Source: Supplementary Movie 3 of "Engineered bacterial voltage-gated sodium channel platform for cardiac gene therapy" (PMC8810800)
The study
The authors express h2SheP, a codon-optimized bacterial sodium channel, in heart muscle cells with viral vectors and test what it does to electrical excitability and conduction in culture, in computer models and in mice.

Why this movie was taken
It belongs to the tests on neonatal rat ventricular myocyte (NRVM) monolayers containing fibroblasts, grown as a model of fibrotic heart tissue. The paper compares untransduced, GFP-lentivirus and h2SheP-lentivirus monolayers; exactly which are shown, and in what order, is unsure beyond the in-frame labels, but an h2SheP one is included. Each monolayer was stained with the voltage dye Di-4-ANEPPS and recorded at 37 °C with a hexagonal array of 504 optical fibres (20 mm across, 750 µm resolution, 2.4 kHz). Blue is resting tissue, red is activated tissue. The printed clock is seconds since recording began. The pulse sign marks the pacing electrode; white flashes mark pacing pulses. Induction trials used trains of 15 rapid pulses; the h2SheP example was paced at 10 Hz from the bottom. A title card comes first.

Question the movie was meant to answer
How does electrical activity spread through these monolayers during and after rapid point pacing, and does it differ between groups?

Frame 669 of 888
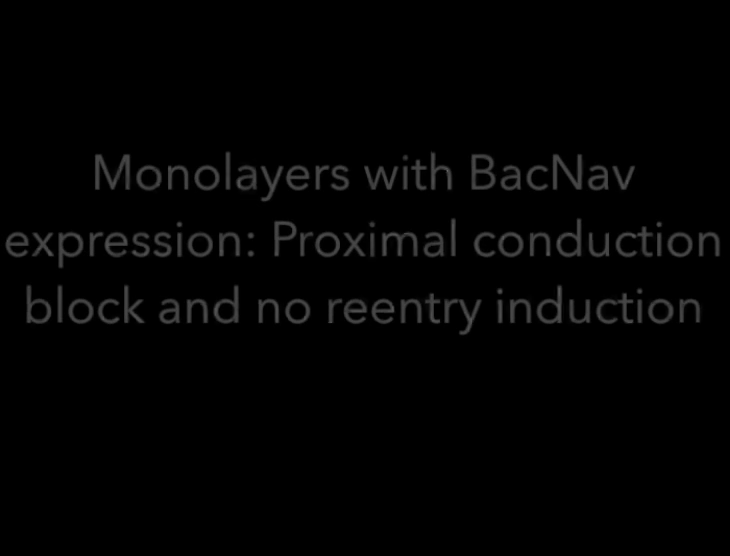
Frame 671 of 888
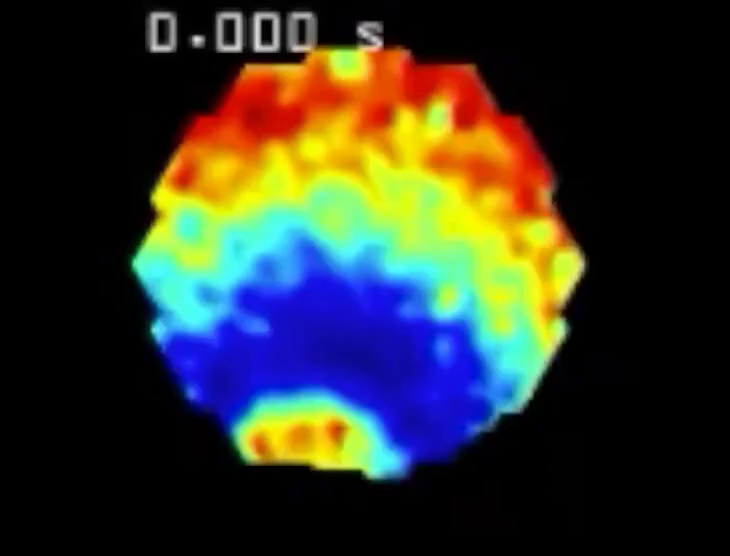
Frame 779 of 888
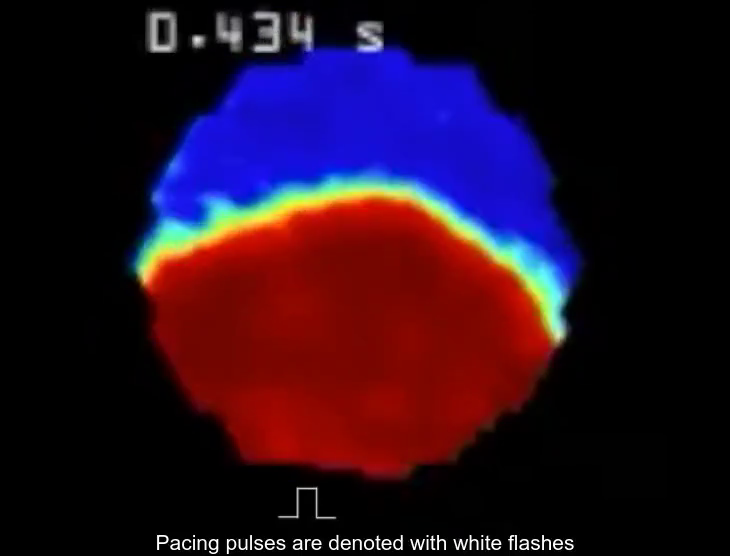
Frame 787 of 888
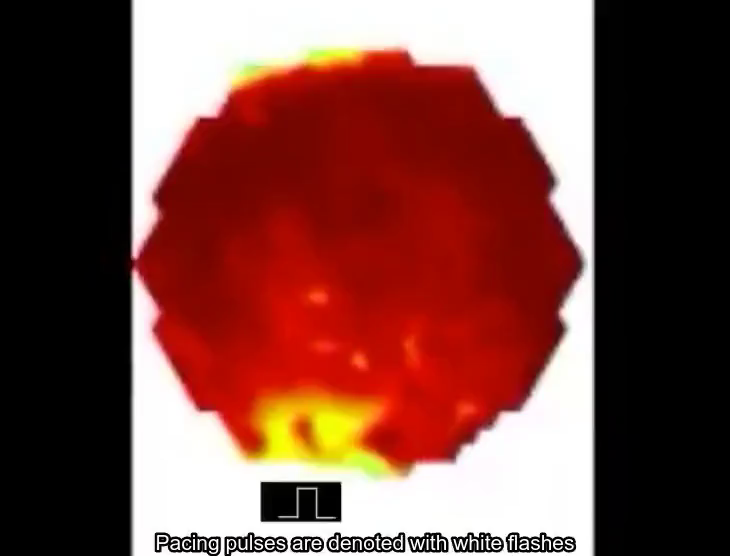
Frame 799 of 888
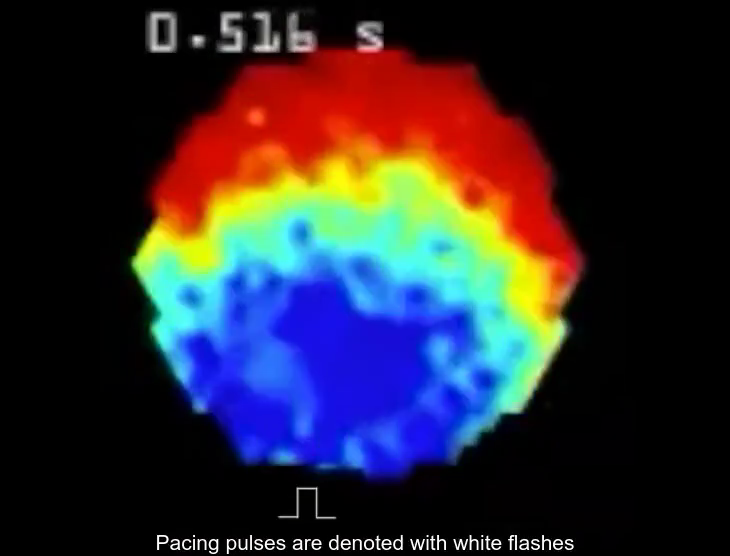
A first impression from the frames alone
Action potential lengthens beside the electrode without extra rest, just before the first refused pulse. Seen: about 75–80 ms after launch this tissue is already repolarizing at 0.164 s, but on the next beat it is still almost wholly depolarized at 0.262 s, before the pulse near 0.270 s. Known: ordinary restitution predicts a shorter or similar action potential when rest is no longer than before. Inference: the lengthening may reflect alternans, calcium-driven prolongation, late current through the added channel, or a shift in capture site. It would convert one-to-one capture to block, so it may be the key step in the proximal filter.

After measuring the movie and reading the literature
Heartbeat signal lengthens before a pulse fails
In one heart-cell sheet carrying a bacterial sodium channel, the electrical beat just before the first ignored pacing pulse lasted longer without extra rest, but the lengthening covered the whole sheet, a similar trend appeared in the one sheet without the channel, and part of it comes from a shifting baseline and the colour scale.

Heart-cell sheets paced too fast eventually ignore some pulses. The first reader noticed that beside the electrode of the BacNav sheet, the beat just before the first ignored pulse stays depolarised longer than the beat before it, without longer rest.

What cannot be tested comes first. These are colour movies of one BacNav and one no-BacNav sheet, at different rates. No calcium signal, raw recording or moved electrode is available, so the cause stays open.

The observation is right for that beat pair. Within 2 mm of the electrode (22 patches) duration rises from 71 to 93 ms. The beats are 98 ms apart, and the second starts no later after its pulse. At 2-4 mm, rest was 33 ms and then 26 ms. It applies to one of two refused pulses; the beat before the second refusal had rested longer.

The interpretation needs cutting back. The lengthening is not confined to the electrode: the second beat is longer in 99-100% of patches in every ring, 1,392 patches of this one sheet, by 12-21 ms. Nor is it clearly due to BacNav: near the electrode of the no-BacNav sheet, paced beats lengthen from 49 to 70 ms, and at one site this happens while rest shortens from 81 to 57 ms. And part is measurement. Supplementary Fig. 9d shows climbing peaks and raised troughs. Read by eye, the gap is 22 ms at a fixed level, 16 ms at half height and about 10 ms after either baseline correction.

Several measurements go against a tidy story. The last beat is short despite the longest rest. One electrode patch reads almost the same at a captured pulse (0.41) and the refused one (0.45), although the wider region was far less recovered at the refused pulse (83% versus 32% above half scale). Far from the electrode the no-BacNav beats lengthen little (47 to 56 ms), so the two sheets are not identical.

My best account, inferred, is ordinary failure of one-to-one capture above the maximum rate, reached through modest lengthening exaggerated by the display. Generic rate memory or calcium-driven lengthening is possible; late BacNav current is unlikely but not excluded; alternans is not clearly seen.

The paper plots the trace and names the one-in-two capture but does not mention the longer third beat. Dependence on earlier beats is already recognised. What is new is only the measurement. Raw recordings from several sheets, motion suppressed and rates matched, would settle it.

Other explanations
1. Pure display/baseline artefact (about 15%). For: D long and E short despite rest; D's excess largely goes after correction. Against: C-B stays near +10 ms and a pulse is refused then.
2. Genuine rate-dependent lengthening, short-term memory or calcium-driven prolongation, generic to these cells (about 18%). For: one no-BacNav sheet lengthens while rest shortens; dependence on earlier beats is recognised. Against: no calcium or patch data; one sheet per group.
3. Late current through h2SheP (about 5%). For: slow inactivation and longer APD80 at 1 Hz; the BacNav lengthening is uniform to 20 mm and the no-BacNav one is not. Against: near the electrode the trend exists without the channel; the paper calls h2SheP largely inactive near 10 Hz in mouse. The two clips differ in rate (8 and 10 Hz), so the comparison is weak.
4. Alternans (about 2%). At 2-4 mm A, B, C are 65, 74, 88 ms, rising. At 9-20 mm B is slightly shorter than A, so a weak component is not excluded.
5. Later launch or shifted capture site: later launch rejected (20 versus 21 ms); a site shift would not lengthen tissue 20 mm away, but was not tested by moving the electrode.

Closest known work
Nearest: PMC8810800 (source, opened): same sheet, trace and 1:2 block. Left as new is only the measurement: C longer than B, sheet-wide, similar trend without BacNav near the electrode.
PMC5832261 (opened by passages): simulated human cell whose duration under fast pacing depends on earlier beats, not only the last rest; same idea, no tissue, BacNav or capture site.
PMC5071848 (opened by passages): earlier BacNav work in rat cardiomyocyte sheets; block under ischaemia, not rate-dependent lengthening.
PMC10371833 (opened by passages): rat ventricular model at 1-10 Hz; background only.
PMC5859380 (opened by passages): restitution in adult rat right-ventricular cells at 1-9 Hz; APD90 restitution unchanged by a late-sodium blocker.
PMC10952556 (opened by passages): motion distorts repolarisation, optical duration and restitution in contracting hearts; supports the artefact rival.
PMC7264405 and PMC13725593: seen in search only.

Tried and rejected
Wenckebach-like later launch: first-red frames suggested +8 ms, interpolated crossings gave 20 versus 21 ms. Electrode-only effect: rejected by distance rings. Alternans: not clearly seen. Threshold choice: lengthening holds at 0.65, 0.5, half-peak and falling-phase centroid; at 0.35 also, but near the electrode only 10 of 22 B beats reach it. All share the saturated display. Trace P0 lay off the array edge and was discarded. No-BacNav beat binning mixes beats at larger distances, so its far rings are weak evidence either way. Fig. 9d values are from points read by eye.

